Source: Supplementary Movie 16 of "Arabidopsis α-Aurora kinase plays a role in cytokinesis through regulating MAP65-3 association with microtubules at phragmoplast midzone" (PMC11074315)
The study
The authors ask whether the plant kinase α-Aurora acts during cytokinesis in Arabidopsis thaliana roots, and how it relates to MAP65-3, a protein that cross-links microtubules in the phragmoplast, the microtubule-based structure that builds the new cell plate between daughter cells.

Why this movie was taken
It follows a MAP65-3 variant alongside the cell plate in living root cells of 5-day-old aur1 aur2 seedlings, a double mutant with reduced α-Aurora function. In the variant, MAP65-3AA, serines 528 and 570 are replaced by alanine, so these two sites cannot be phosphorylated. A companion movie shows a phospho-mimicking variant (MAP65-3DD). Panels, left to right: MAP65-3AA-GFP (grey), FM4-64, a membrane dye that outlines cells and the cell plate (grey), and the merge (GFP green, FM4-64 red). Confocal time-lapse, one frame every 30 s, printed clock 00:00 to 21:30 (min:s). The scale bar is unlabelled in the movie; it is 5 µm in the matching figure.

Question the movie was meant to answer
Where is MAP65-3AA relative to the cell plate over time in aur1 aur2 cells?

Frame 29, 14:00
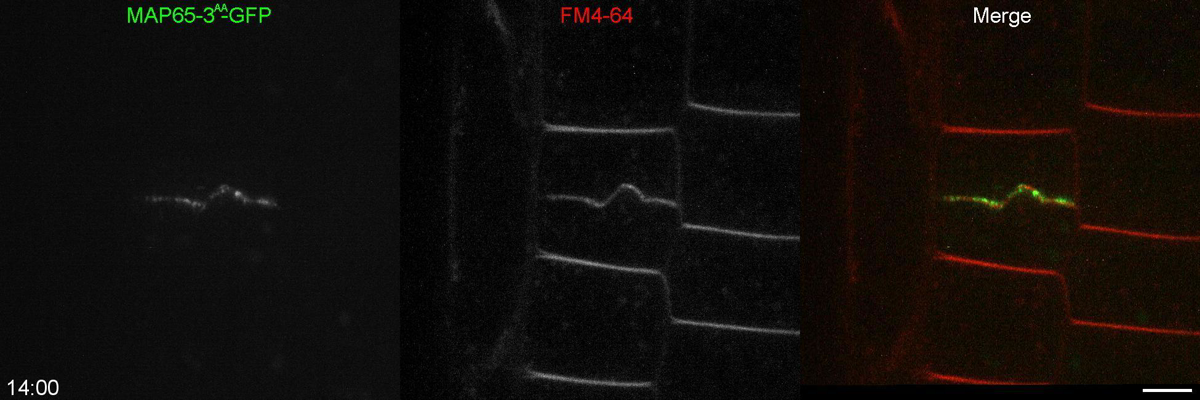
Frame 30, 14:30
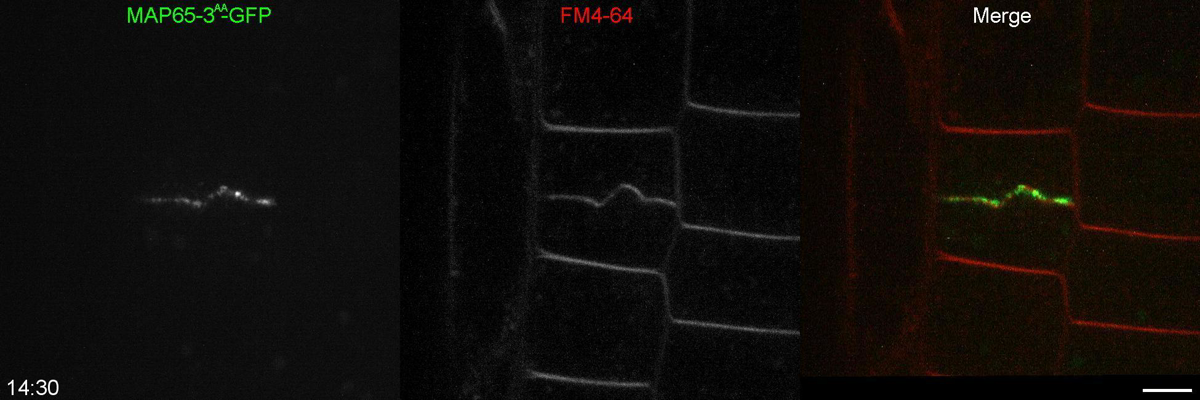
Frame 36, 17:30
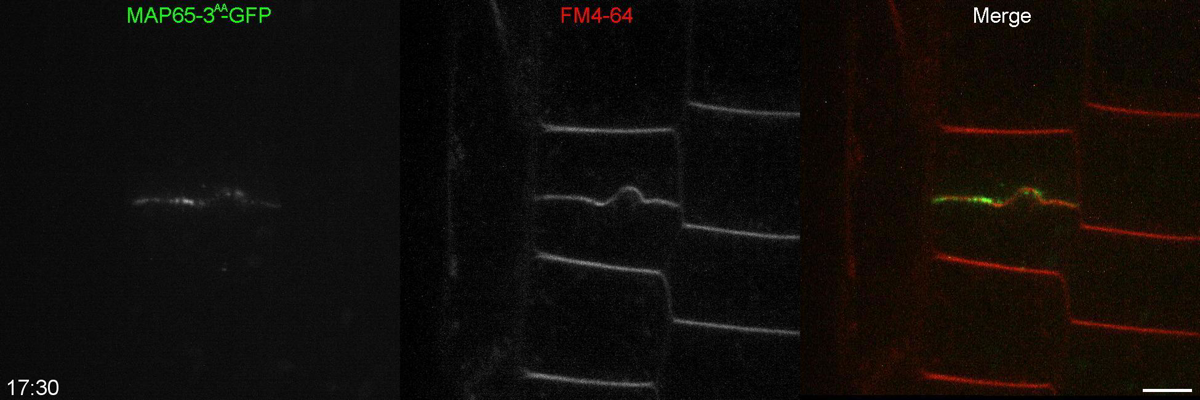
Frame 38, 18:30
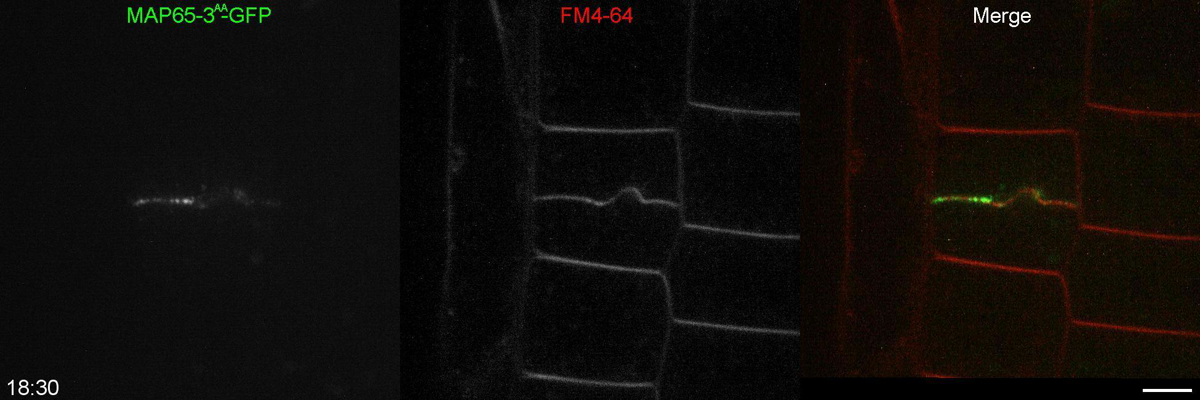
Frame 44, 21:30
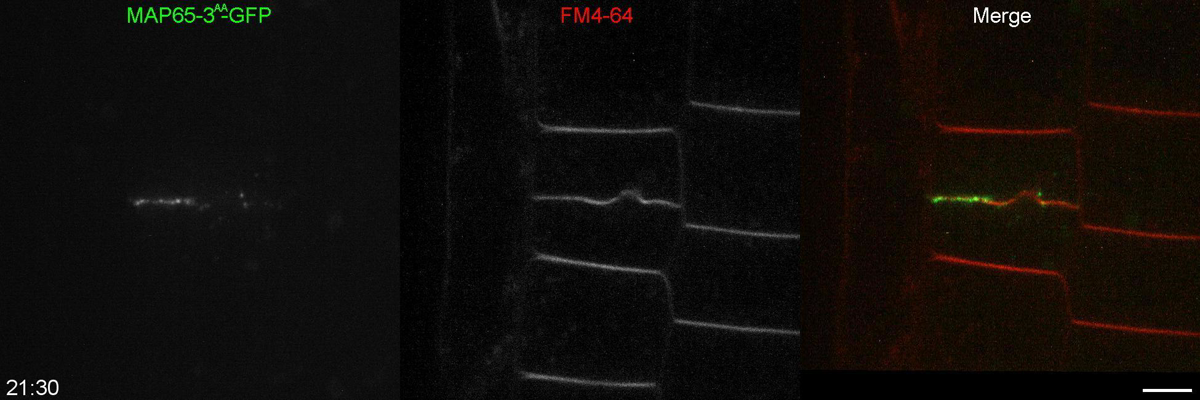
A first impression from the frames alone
Retained MAP65-3AA ends at a sharp boundary that stays put where the plate starts to bend. Frames: up to about 15:30 MAP65-3AA puncta sit inside the trough. By 16:30-17:30 the trough bottom is empty and the label stops abruptly just outside it. The boundary then hardly moves until 21:30, while the flat arm from there to the side wall stays labelled. Established: phragmoplast clearance normally follows the expanding rim, so its trailing edge should move outward. Inference: release advanced a short way and then stopped, leaving two states on one continuous membrane. The stop lies close to the cell midline and to the change from curved to flat plate. It could therefore mark a seam between two phragmoplast segments, a difference in plate maturity, or a curvature limit. Slow uniform unbinding would give a gradient, not a step.

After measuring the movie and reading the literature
Lingering cross-linker ends at a fixed edge
In one mutant root cell, a microtubule cross-linking protein lingers on the last-built arm of the new cell wall and ends at a sharp edge that stays put for four minutes; the edge is the inner side of a long-lived bright clump, and nothing here shows that the bend in the wall sets it.

Limits first. This is one cell of one, in one optical plane, with no tubulin or plate-maturity marker. Cause cannot be tested, and only one other opened movie (S11) has a bent plate.

The cell plate joins the right wall early and the left wall last. MAP65-3AA lingers along it in bright puncta. From 17:30 the left arm is bright, the trough beside it dim, and a sharp edge divides them. Traced along the plate, the edge sits at x=192.3-193.7 px in 9 of 9 frames (36-44), stable to about 0.05 µm, while the membrane dye continues through it and is brighter in the dim part. It survives heavy smoothing, with a 2.9- to 4.5-fold difference between 2 µm stretches on either side. It is therefore a real difference between two stretches, not only a gap between dots.

Several details need correcting. The trough is not empty but decays from 28 to 12 units. The edge lies about 0.8 µm outside the trough bottom, on gently sloping plate. The labelled arm is uneven, with dim gaps; a fall inside it is steeper than the boundary in 3 of 9 frames. A steep fall was already present at x=194 in frames 21-27. While the edge stays still, label inside the arm shifts outward by about 0.5 µm, so the arm as a whole is not frozen.

My preferred reading (about 65%) is that the edge is the trailing side of protein retained on the last-attached arm, marked by a long-lived cluster. The paper reports accumulation at the trailing edge in aur1 aur2. In this cell, fading runs roughly from the first-attached side to the last (rho -0.85), but coarsely: most right and arch bins peak together near frame 30, and one trough bin peaks before the arch. That residual microtubules hold the protein is inferred from the authors' reply. Pattern persistence does not distinguish this movie from the others and in fact is lowest here.

In the phospho-mimic movie the left inner edge moves outward from x=202 to 173 as its rim advances, but the right one moves only from 224 to 231 and stays at 231-233 from frame 22, with the right-hand peak itself nearly still. A stationary inner edge is thus not unique to MAP65-3AA. Curvature is weakly opposed by S11 and Fig. 5e-f, where unmodified protein stays on bent plate. A maturity border stays open.

Fig. 7d shows this cell to 17:00 only. The nearest independent study, on sac9-3, already describes a one-sided persistent MAP65-3 pool with an inner domain. What is left as new is a fixed edge in one cell.

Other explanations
1. Real border in plate maturity or membrane identity, about 15%. For: sharp, fixed, survives smoothing; PMC10355833 finds lipid domains on unilaterally attached plates. Against: FM4-64 has no matching step; no maturity marker, so untested.
2. Seam between phragmoplast segments, about 8%. For: an edge at x=194 from frame 21. Against: none direct; needs tubulin and volume data.
3. Curvature limit, about 5%. For: a bend nearby. Against: edge about 0.8 µm off the trough bottom; arch labelled until about frame 35; in S11 and Fig. 5e-f label persists on bent or branched plate, though with unmodified MAP65-3.
4. Optical section or focus, about 5%. For: one plane; brightness jumps near frame 30. Against: FM4-64 continuous and brighter in the trough. GFP depth untested.
5. Bleaching, about 2%. Total contour GFP falls only from 3519 to 3188 over frames 36-44, while the outer left arm gains.

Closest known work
PMC11074315 (source, opened at passages plus Figs 4-7): same cell, same retention, and trailing-edge accumulation in aur1 aur2. It does not give the edge's fixed position or the last 4 min.
PMC10355833 (opened at passages): the nearest independent work. Attachment is asynchronous; in sac9-3 a persistent MAP65-3 pool lies on one side, its inner-to-outer width is measured over time, and branches start from its inner domain. Same: one-sided retention with an inner border on a partly attached plate. Differs: another mutant, wild-type MAP65-3.
PMC7866812 (search abstract only, not opened): katanin is important for timely disappearance of phragmoplast microtubules.
Left as new: only that in one AA cell the inner edge stayed within about 0.15 µm for 4 min.

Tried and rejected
Plate leaving focus, drift and bleaching were rejected as sole causes. My earlier argument that the step is no more than an ordinary gap between puncta was tested and dropped: the step survives smoothing in 9 of 9 frames. My earlier use of stationary streaks as a distinguishing sign was dropped: the lag correlation is lowest in this movie. Crops in checks missed the plate and were redone. S10 and S14 kymographs contain row-finding or stage jumps and are weak evidence. Repeated frames: none.

